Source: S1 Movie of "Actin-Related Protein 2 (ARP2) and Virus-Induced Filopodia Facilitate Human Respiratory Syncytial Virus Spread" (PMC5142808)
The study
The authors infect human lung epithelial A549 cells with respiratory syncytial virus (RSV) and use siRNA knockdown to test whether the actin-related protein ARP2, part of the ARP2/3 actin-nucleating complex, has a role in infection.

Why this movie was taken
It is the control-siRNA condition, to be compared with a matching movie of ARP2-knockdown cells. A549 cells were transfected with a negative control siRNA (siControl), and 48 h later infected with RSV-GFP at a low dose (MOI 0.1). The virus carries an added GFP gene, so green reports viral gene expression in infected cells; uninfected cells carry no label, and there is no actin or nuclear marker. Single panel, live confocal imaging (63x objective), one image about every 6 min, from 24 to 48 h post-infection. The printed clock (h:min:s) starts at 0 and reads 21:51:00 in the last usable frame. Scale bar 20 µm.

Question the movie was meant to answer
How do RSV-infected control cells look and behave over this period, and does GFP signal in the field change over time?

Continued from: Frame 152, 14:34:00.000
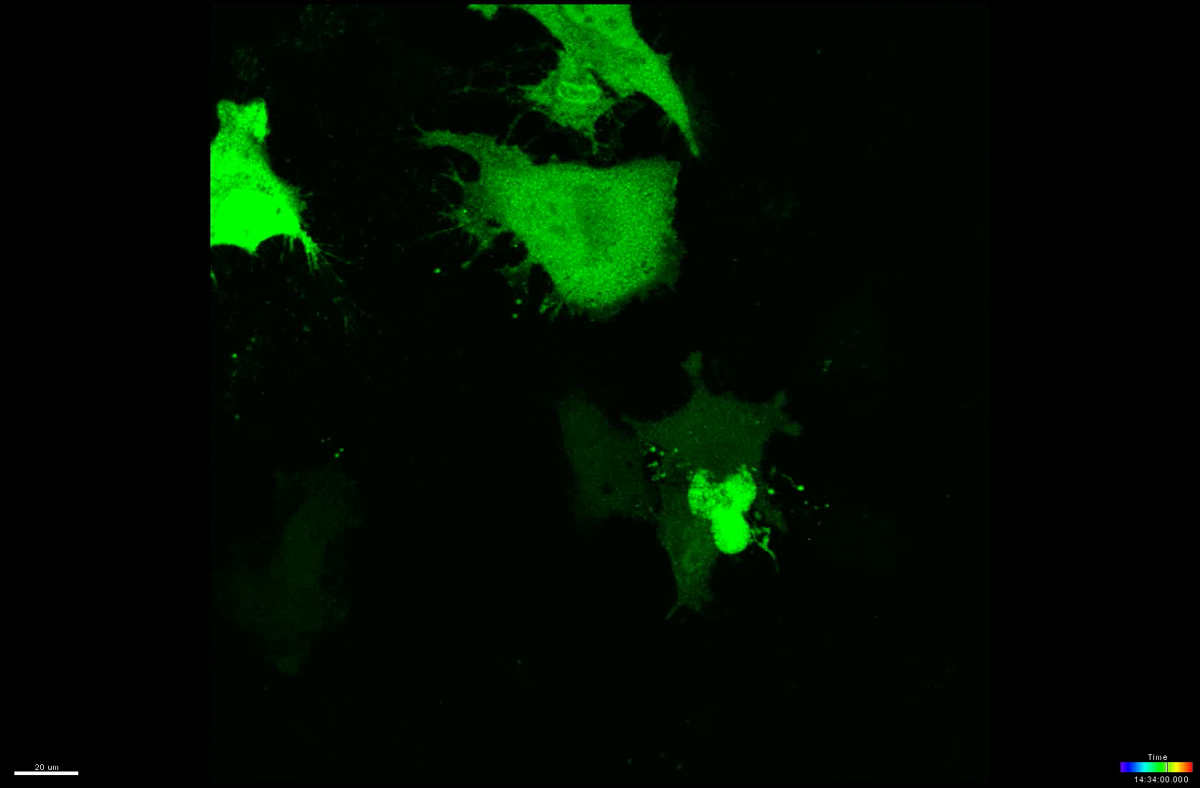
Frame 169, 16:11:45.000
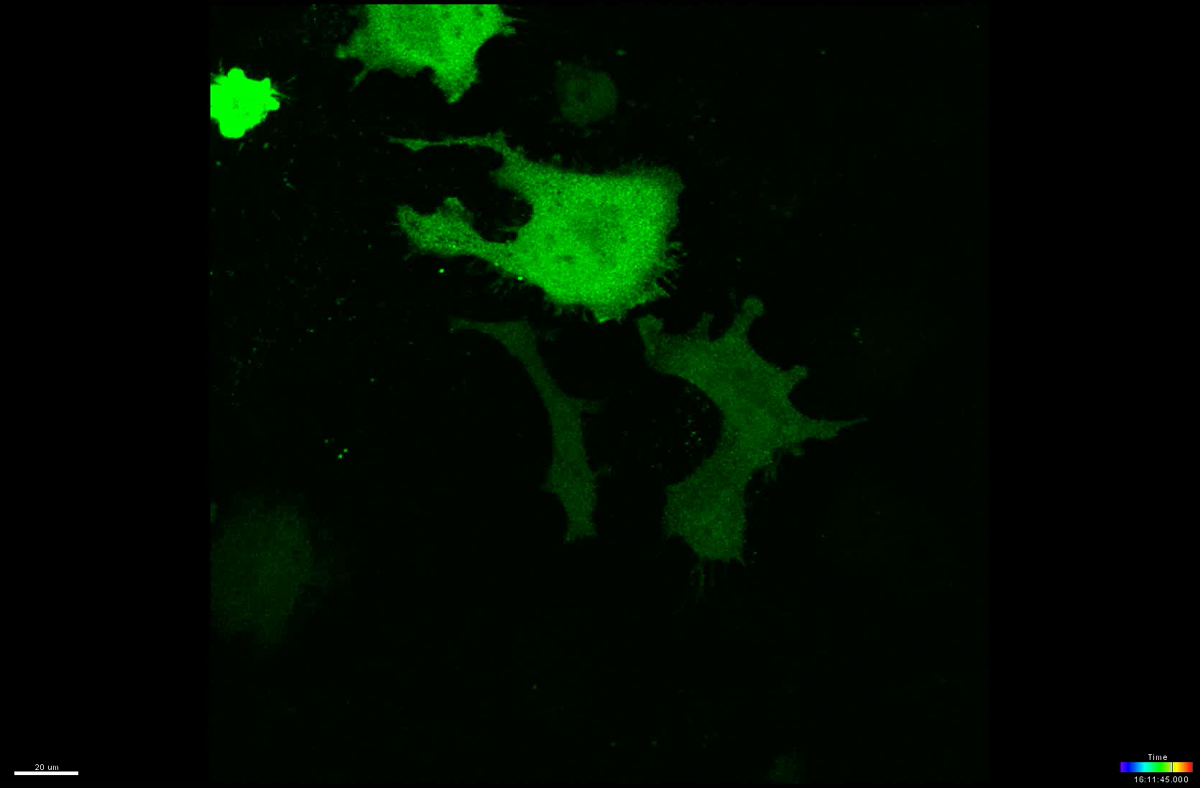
The remains of the sixth collapsed cell faded largely in place between 14:34 and 14:57, and the two faint cells beside them survived. They showed no abrupt gain in GFP, and the few specks over them stayed put as their margins withdrew, leaving most outside. This favours lysis over the uptake I suggested.

The seventh contracted cell has probably died too. Its fibres thinned until about 15:37, it became a compact oval by 15:54, then faded steadily in place to a dim, rounded body by 16:11. GFP leakage would explain this, though focus loss could contribute. The upper-edge cell pulled free of it, so the overlap was not fusion.

The saturated cell at the side was still spread and lobed at 16:06 but a knobbly ball by 16:11: an eighth collapse, its outcome unknown. The broad central cell's margin retracted between anchors while it built a lower lobe by 15:25; it brightened while still spread, consistent with continuing viral expression. The long, faint cell crawled off as a spindle.

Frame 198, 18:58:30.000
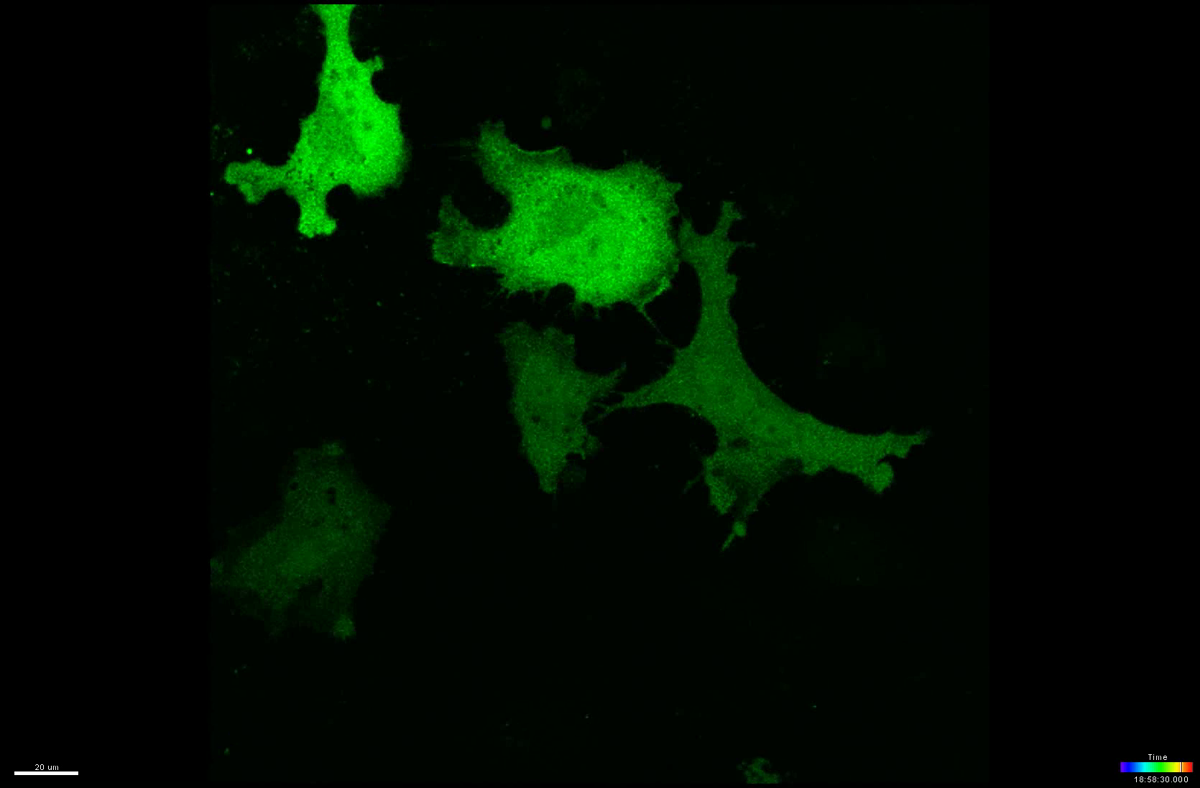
The eighth collapsed cell has died. It stayed compact among retraction fibres until about 16:40, bristled with blebs and beaded, branching processes by 17:09, and held that form until 18:29. Then its branches rounded into smooth bodies that dimmed in place together with the core, losing most of their GFP by 18:41. This favours apoptotic disassembly ending in membrane failure over detachment. The upper-edge cell had reached the remains with a lobe and now occupies part of their site; its brightening fits rising viral expression, though its narrower, thicker shape contributes.

The two faint cells narrowed at their junction, parted by 17:15 and touched again by 18:01. From about 18:24 no boundary separates them, and two ovals with dark nucleoli, probably their nuclei, lie side by side in continuous cytoplasm. In other work RSV F on infected cells fuses them with neighbours into syncytia (PMC3749528), so fusion is likely here, although similar GFP levels could hide a tight contact.

The spindle crawled away behind a ruffle-like lobe, then reversed, broadened and brightened, now touching this pair. The broad central cell stays put, and its arm met the upper-edge cell only briefly. Infected survivors thus keep protruding while viral GFP rises.

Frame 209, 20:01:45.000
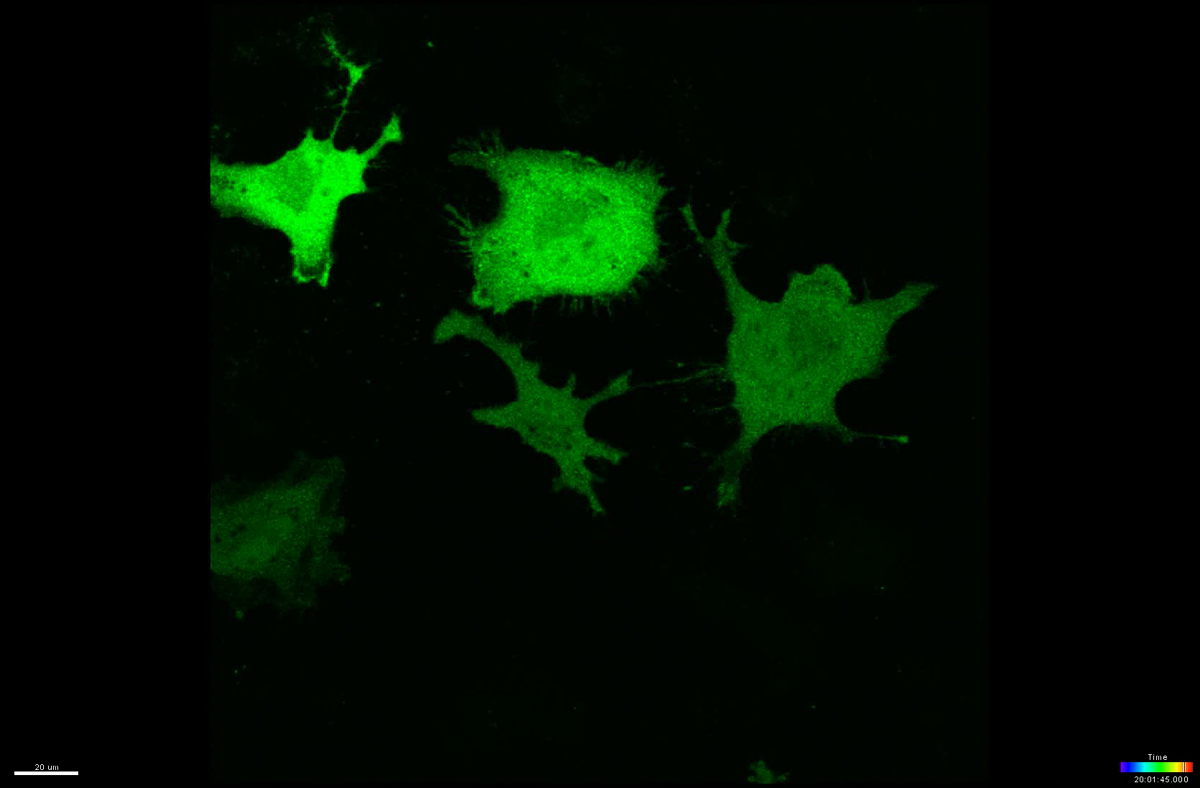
The two rejoined infected cells now behave as one body, which makes fusion into a small syncytium the best reading. Their long arms drew in and the body gathered into a single polygon of about 2,500 µm², close to the 2,400 µm² the pair covered before they parted, with GFP still on their joint rising trend. Neither cell therefore left. Two groups of dark nucleoli lie in the continuous cytoplasm, although without a nuclear or membrane marker tight overlap is not excluded. From 19:10 to 19:21 the body built a curved, GFP-rich rim on its free side, probably a ruffle, and pushed this out as a lobe by 19:50. By 20:01 only a pointed process and a rounded lobe remained, so protrusions still turn over within tens of minutes.

No cell collapsed abruptly in this hour. The upper-edge cell moved roughly 20 µm toward the side. Its stout tail let go of its anchorage, then thinned to a branched, beaded strand, as myosin-driven rear retraction would do. The central cell stayed put, drawing its lobes into spikes, and touched the spindle-derived cell only transiently. That cell's arm to the polygonal body was stretched to a thread. Since both already express GFP, this tether shows no transmission.

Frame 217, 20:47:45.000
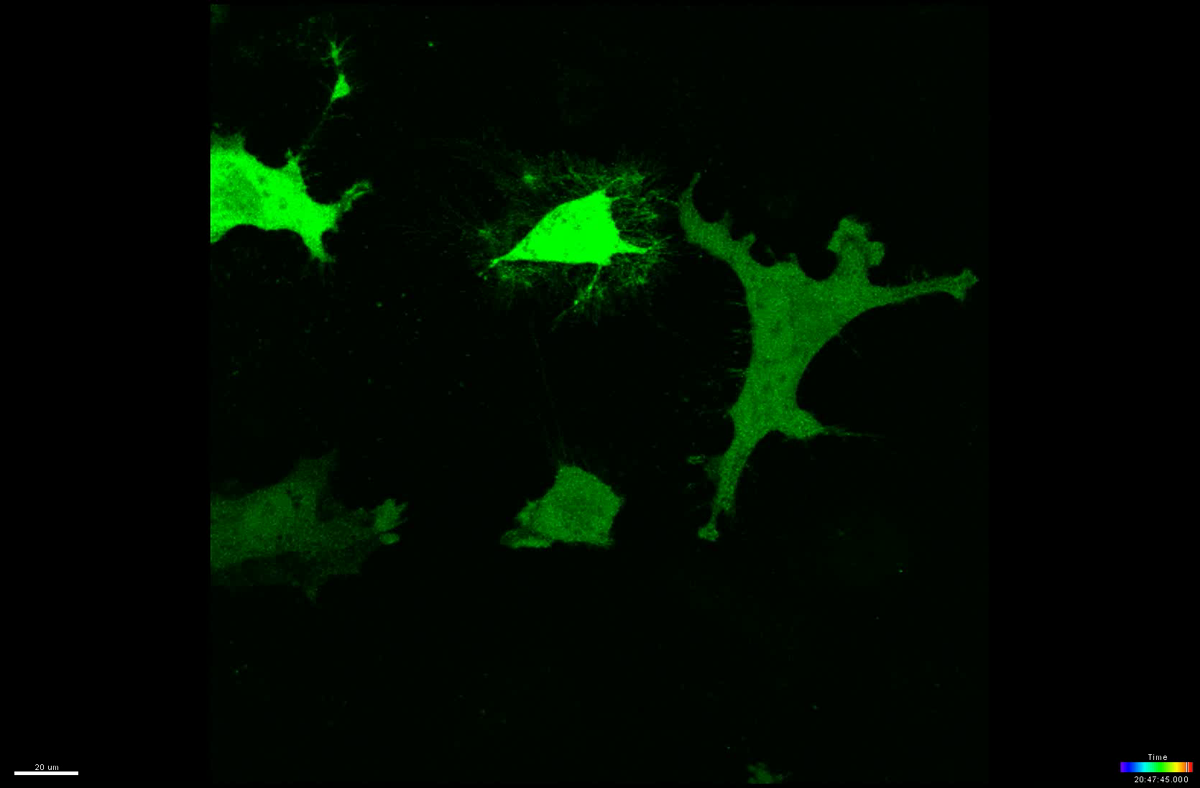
The broad central cell, which had held its ground for hours while viral GFP rose, is the ninth infected cell to collapse. Its spread body, over 50 µm wide, contracted to a compact mass between 20:01 and 20:07, as if actomyosin tension tore it from its adhesions. It rounded by 20:19, sprouted beaded processes by 20:30, and is now an angular core amid branched fibres across its old footprint. Earlier cells broke up or faded after this branched phase, so apoptosis is likely, though its core remains whole. Thickening can explain its sudden brightening.

The dimmer survivors stay motile. The spindle-derived cell lost its tether to the polygonal body by 20:19, pulled in its long arm, and crawled about 30 µm away behind a ruffle-like front, trailing thin retraction fibres. The polygonal body, probably two fused cells, narrowed as it lengthened its arms as a single unit, one reaching the collapsed cell's fibres only after the collapse. A dim edge cell pushed out a blunt lobe by 20:24, which then shrivelled.

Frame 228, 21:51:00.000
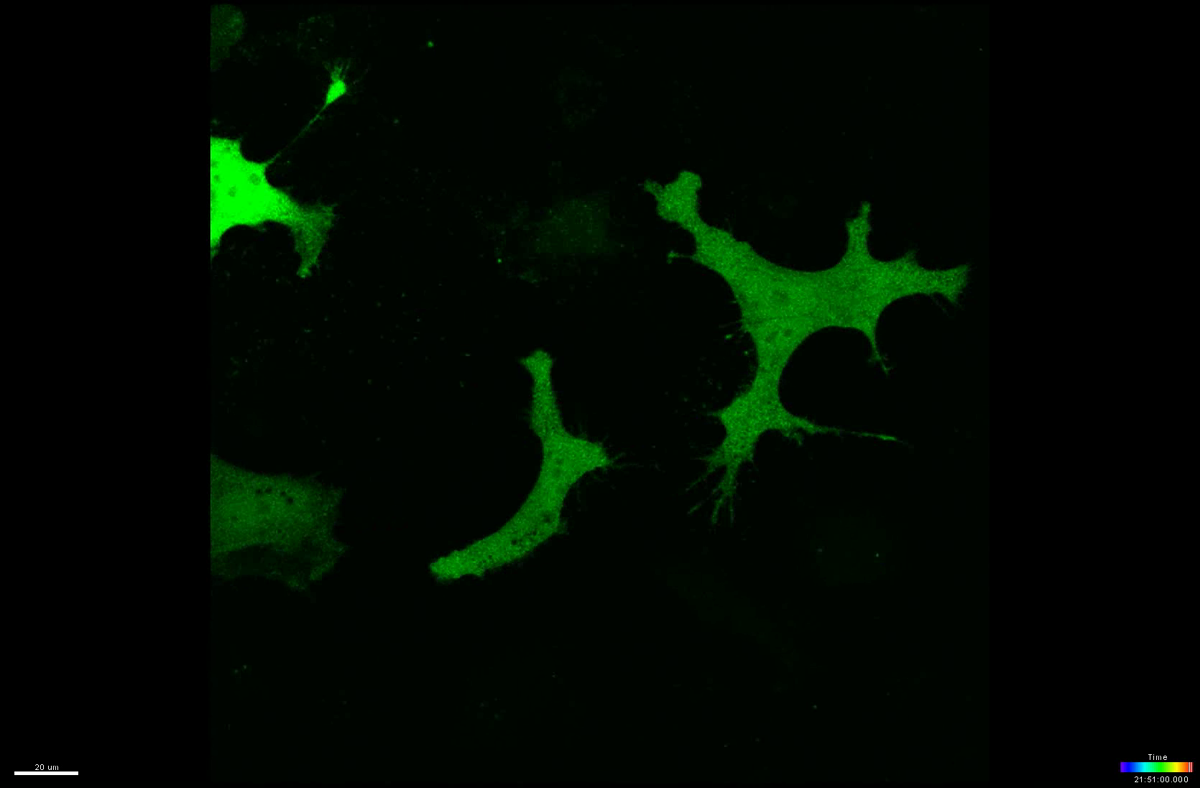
The ninth collapsed cell has died by losing membrane integrity. Its core stayed whole until 21:22, then swelled out two smooth, rounded blebs by 21:28. They enlarged while the core dimmed and its branches beaded; the blebs and core then lost about nine-tenths of their GFP together between 21:39 and 21:51, leaving only a faint, core-shaped ghost. Fading in place favours GFP leakage over detachment, as in most of the earlier collapsed cells. The balloon-like blebs suggest osmotic swelling, as in secondary necrosis, though primary lytic death is possible.

The survivors stay motile. The spindle-derived cell pushed a ruffle-like lobe back along its old retraction fibres by 20:59, let it shrivel, then rebuilt it as a roughly 25 µm arm while its opposite end advanced, stretching the cell into a crescent. The polygonal body, probably a syncytium, remodelled its arms without net travel or separating. Both brightened, consistent with rising viral expression, though narrowing contributes in the crescent-shaped cell.

By about 46 h post-infection, then, these ARP2-retaining cells still protrude while viral GFP rises, but deaths of strong expressers keep field GFP from tracking infection.

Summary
RSV's polymerase transcribes the viral genes, including the added GFP, in the cytoplasm, so GFP brightness follows viral gene expression in each cell. At 0:00 (24 h post-infection), three A549 cells expressed strongly and three weakly. More became detectable from about 1:10, 2:10, 4:15 and 9:20, the last three in place, probably infected before filming or early in it. Weak expressers generally brightened while crawling. They built lamellae, ruffle-like fronts and spikes, pulled in their tails, and made contacts that often lasted only minutes to hours, as expected where ARP2/3 is available, although actin was unlabelled.

From 1:26 to 20:07, nine infected cells contracted abruptly. Most blebbed or sent out beaded branches, then broke into bodies or faded in place, which suggests apoptosis ending in secondary necrosis. The brightest cell collapsed at 12:39-12:44 and was fading by 14:34; the ninth was a faint ghost by 21:51. From about 18:24, two weak expressers probably fused. By 21:51, survivors were still branched, protrusive and moderately bright.

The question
The movie answers partly. Infected control cells are adherent, spiky and motile, with protrusions that turn over within tens of minutes (0:00, 8:14, 21:51). GFP changes with time: it rises in individual cells, and the lone bright cell went from no saturated area at 0:00 to about 60% by 6:20. Field signal above background roughly doubled by about 11:00, then fell below its starting level by the end, because bright cells died and cells crawled in and out. Saturation makes the early rise an underestimate.

The movie does not show cell-to-cell transmission: newly visible cells could have been infected earlier, and observed contacts joined cells already expressing GFP. The companion ARP2-knockdown movie also shows at least two infected cells contracting and vanishing, so these deaths do not depend on retained ARP2; its effect on protrusion and spread needs a matched comparison of many cells.

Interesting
First, collapse takes about six to twelve minutes after hours of stable spreading, a branched phase of up to two hours usually follows, and GFP then fades in place, often within 6-20 minutes (1:26-3:50, 7:11-8:55, 20:01-21:51). Actomyosin contraction, apoptotic disassembly and final membrane rupture could explain this. I am confident of the sequence and moderately confident of apoptosis. In the mock-infected companion movie, the abrupt contraction I examined ended in division into two daughters, unlike any here. Caspase and membrane-integrity dyes, caspase or ROCK inhibitors, and imaging-matched uninfected controls would test it.

Second, moving and dying cells leave GFP-filled specks on the substrate (1:37, 14:34). They could be retraction-fibre fragments, migrasomes or apoptotic bodies, and might carry virus. I am confident they are cell-derived, but their infectivity is a guess. Staining for RSV F and N, with electron microscopy and infectivity assays, would decide.

Third, two separate cells (17:15) met and became one body with no visible boundary, two groups of nucleoli and their combined area and GFP (18:24-21:51). RSV F-driven fusion is the likely cause, with moderate confidence, because overlap could look similar. Nuclear and membrane markers, or mixing of two differently labelled cytoplasms, would test it.

